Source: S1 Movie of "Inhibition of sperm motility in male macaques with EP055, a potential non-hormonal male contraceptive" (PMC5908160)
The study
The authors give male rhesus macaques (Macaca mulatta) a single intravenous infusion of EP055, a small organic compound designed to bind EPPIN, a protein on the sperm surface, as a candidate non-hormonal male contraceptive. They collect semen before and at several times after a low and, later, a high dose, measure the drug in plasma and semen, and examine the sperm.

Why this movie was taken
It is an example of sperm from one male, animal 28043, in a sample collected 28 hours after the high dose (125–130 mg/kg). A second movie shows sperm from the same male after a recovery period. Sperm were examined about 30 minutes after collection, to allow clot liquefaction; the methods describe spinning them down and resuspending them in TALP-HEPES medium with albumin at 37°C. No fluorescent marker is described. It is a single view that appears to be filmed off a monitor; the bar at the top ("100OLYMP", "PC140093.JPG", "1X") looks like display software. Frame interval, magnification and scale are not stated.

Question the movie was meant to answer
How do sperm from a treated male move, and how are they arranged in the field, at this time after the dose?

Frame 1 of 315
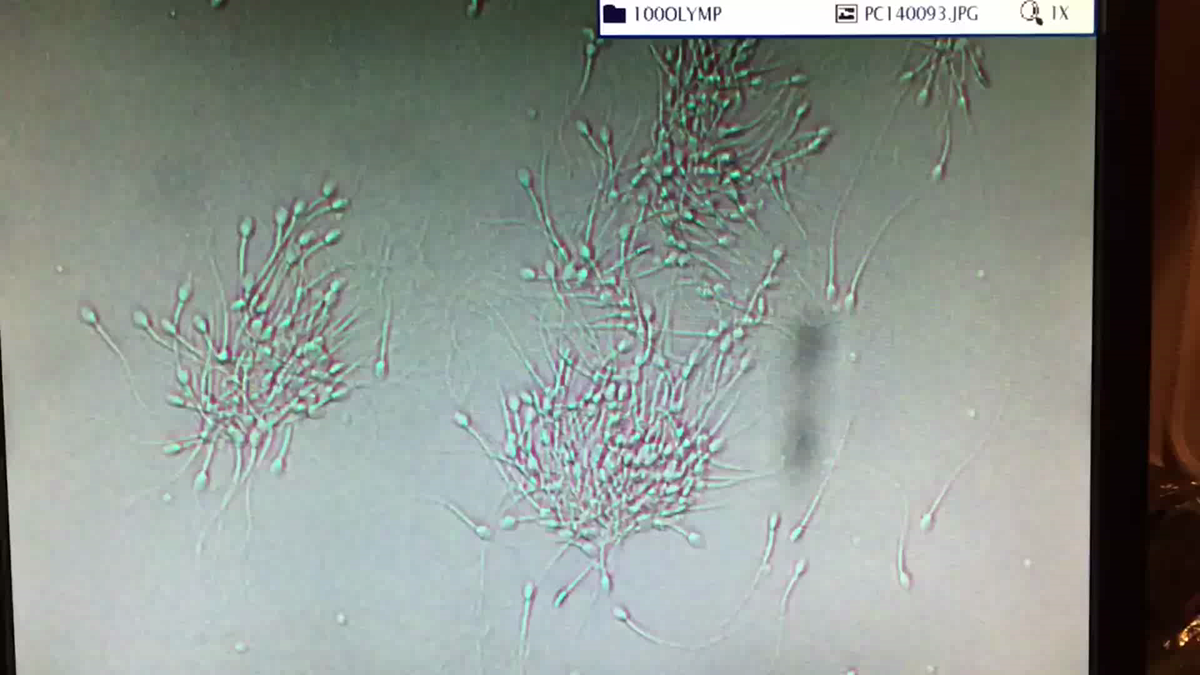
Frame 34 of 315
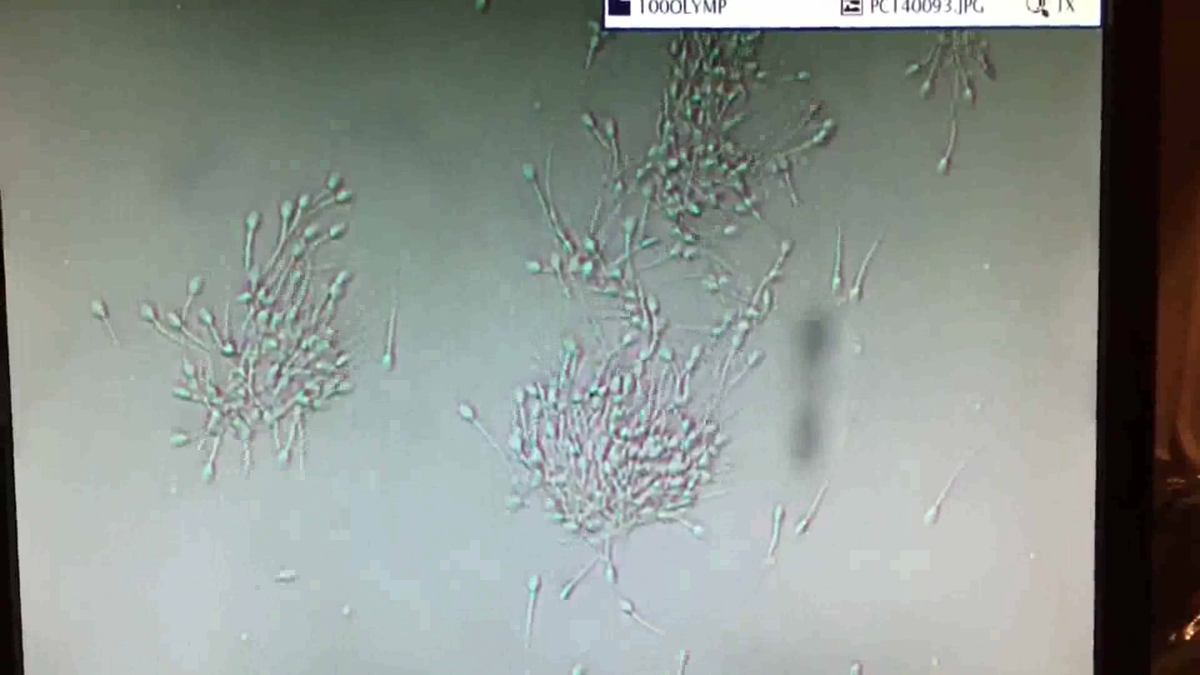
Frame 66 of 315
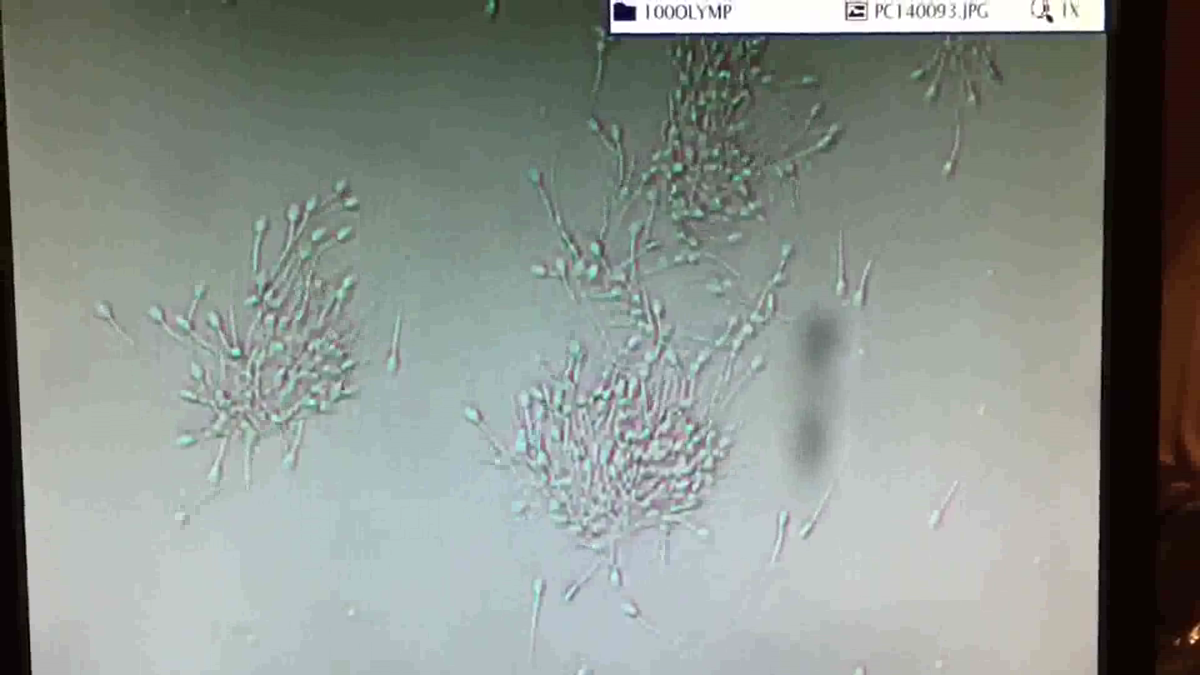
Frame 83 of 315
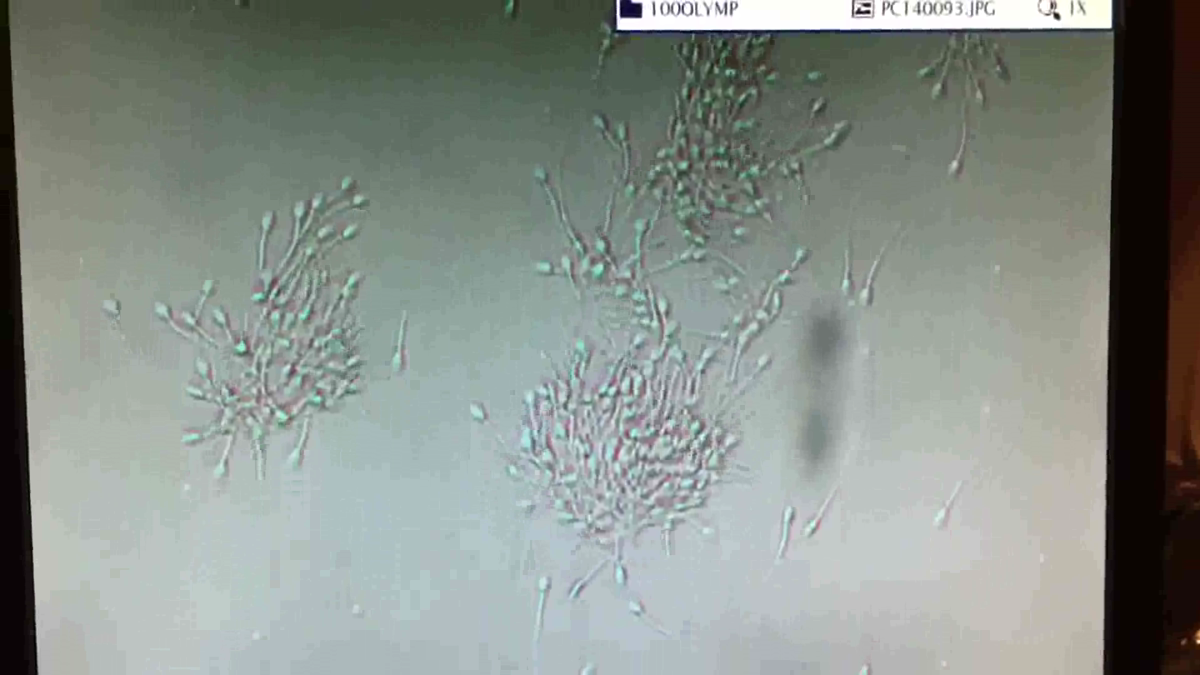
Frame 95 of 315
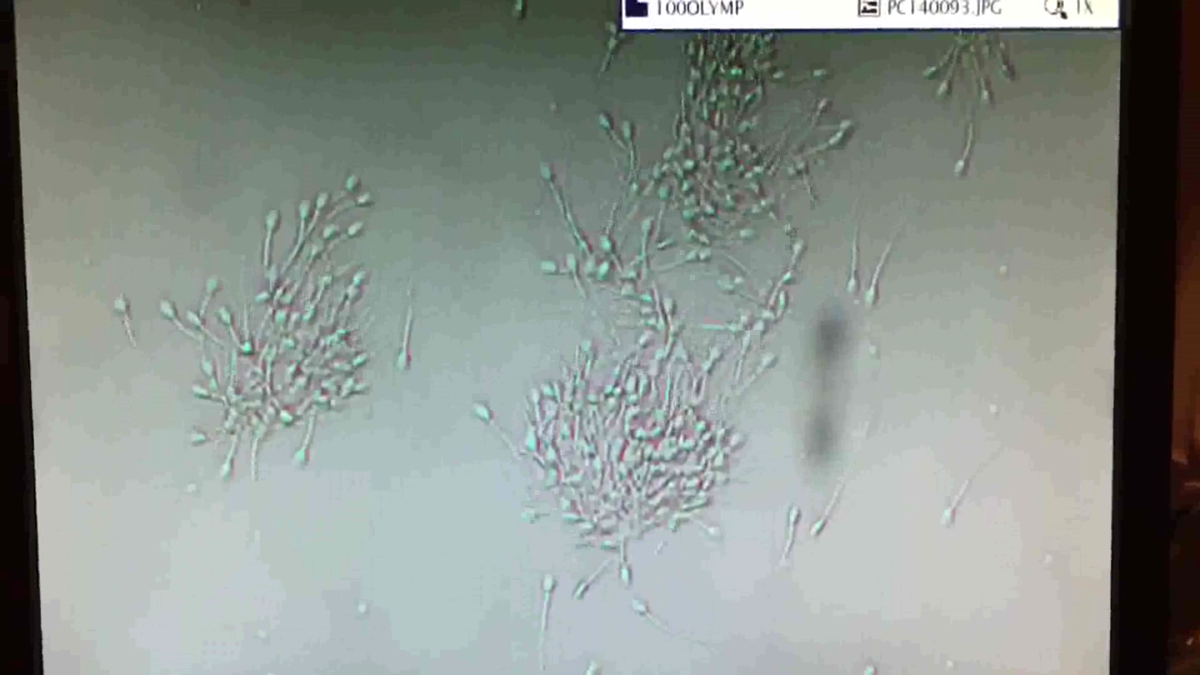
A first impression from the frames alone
Resting clump cells mostly point head-out, but captured swimmers go in head-first and keep a moving tail outside. Seen: many marginal sperm have heads outward and flagella running into the clump. Swimmers that stop at the large clump (about 56-103 and 241-315) have the head inside and a free tail at changing angles. The clearest persistently moving tail, below the left clump, also belongs to a head-in cell. Inference: two attachment modes may coexist. Cells already still, or gathered by pelleting, could be joined along their tails, while motile cells are later held by the head. Orientation could then mark which clumped cells are still active, and the observed head-first captures would not explain how most of the clump formed. EPPIN or clot protein on different surface regions might underlie the two modes. A head-out cell's beat would be hidden inside the clump, so the link to activity may be biased.

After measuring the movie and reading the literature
Clumped monkey sperm point outward both ways
In the first, sharpest frame of this one movie, 22 heads and 23 tails stick out of two sperm clumps, and video compression then hides most of the tails, so the impression that clumped sperm mostly point head-out does not hold; whether direction goes with activity cannot be tested here.

What could not be tested comes first. Linking orientation to activity needs beating scored in both classes, lasting capture, a viability stain and an undosed clump. This file offers none of these, and I had no calls left for a second, blinded count. The link is therefore undecided.

The first reader saw marginal sperm mostly pointing head-out, newcomers entering head-first, and a beating tail on a head-in cell. After registering the shaky movie, the last two hold in part. A tail below the left clump swings throughout while neighbouring heads stay still, and it belongs to a head-in cell. All three arrivals I followed were head-first, as any swimmer would be, but none is followed to a lasting capture. The first has lost its visible tail by about frame 109-115, through release or compression.

"Mostly head-out" does not hold over the two clumps. In frame 1 there are 22 outward heads and 23 outward tails: 16 and 12 on the left clump, 6 and 11 on the large one. So the left clump leans slightly head-out and the large one tail-out. Heads remain visible in 22 of 22 cases; outward tails fall from 22 of 23 in frame 1 to 10 of 23 by frame 10. Some of that is tails moving off the measured point, but some fade in place. Later frames thus favour heads.

On activity the evidence points both ways. Two of 22 head-out cells rock clearly, two more are doubtful, and a detached cell with its tail toward the clump pivots all movie. But 18 of 22 head-out heads are as still as single still cells, which favours the first reader. Buried tails cannot be seen, and a search for beat frequency did not separate moving from still cells.

My reading is a mixed clump seen through a visibility bias. That cells are held wherever they touch is inference; the cause of the clumping is untested. The cells were pelleted before viewing, clumps are also listed at 408 hours of recovery, and S2 has no clumps in which to check orientation.

The paper reports the clumping, shows this field in Fig 4C, and scores 99% of the sample as moving without progress, without discussing orientation in the passages I read. The nearest opened work is bovine head-to-head agglutination. What remains new is a rough orientation count from two clumps of one male.

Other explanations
1. First reader's two modes (already-still cells joined along tails, motile cells held by the head). For: 3 of 3 arrivals head-first; 18 of 22 head-out heads still; clearest beating tail head-in. Against: 2 of 22 head-out cells rock, orientation totals equal, head-first arrival is expected anyway, lasting capture 0 of 3. About 20%; raised from my first draft because most head-out heads are still.
2. Live cells tethered by the tail, which would then rock head-out. For: (185,290), (743,360), the detached pivoting cell, and a slow cell at the right whose tail points to the large clump and which drifts nearer over about frames 165-250. Against: no attachment point seen; detached cells may be stuck to glass. About 15%, can coexist with the others.
3. Pelleting or incomplete liquefaction gathers cells regardless of drug. For: spun at 200 g and resuspended; 'Clumps: Yes' at 408 h of this male's recovery. Against: S2 has no large clumps; clump entries are blank for the three normal samples. Concerns the cause of clumping; not excluded.
4. Camera or registration motion alone. Against: still neighbours beside moving cells in the same stack. Under 5%.

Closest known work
Nearest opened: PMC7463926 (passages), bovine head-to-head agglutination: agglutinated sperm stay motile longer (43.6% vs 25.1% at 5 h). Same: attachment site and activity in sperm clumps. Differs: bull, spontaneous, head-to-head. Left as new: only a rough count of both orientations in 2 clumps of one EP055-treated macaque.
PMC5908160 (source, passages): same clumps, orientation not discussed.
PMC8490572 (passages): stallion head-to-head agglutination in capacitation media, agglutinated sperm thought largely motile and membrane-intact; no drug.
PMC10062632 (passages): anti-CD52g antibody agglutinates sperm; no orientation passage found.
PMC10474283 (searched inside, no match for clump, aggregat, agglutin, flagell, acrosom) and PMC3846889 (passages): EPPIN-semenogelin binding, nothing found on clump orientation.
Mixed head and tail agglutination is textbook semen analysis (established knowledge, not retrieved).

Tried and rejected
Beat spectra: no reliable frequency; the tail's peaks are only weakly above a shuffle null, and a still control head, (270,211), also exceeds its null, so the test does not discriminate. Event A tail was below its null. Standard-deviation maps: dominated by edges and shake. Activity of all outward tails: not scorable. Reference cells (482,528) and (903,592) failed tracking and (800,565) matched at 0.0; none used as still controls. First registration script failed, replaced. Draft claims withdrawn: that orientations are 'equal' in each clump, that cells of both orientations move in general, and 90% confidence against orientation as an activity marker. Not run, no calls left: second blinded count, top clump count, S2 Fig.

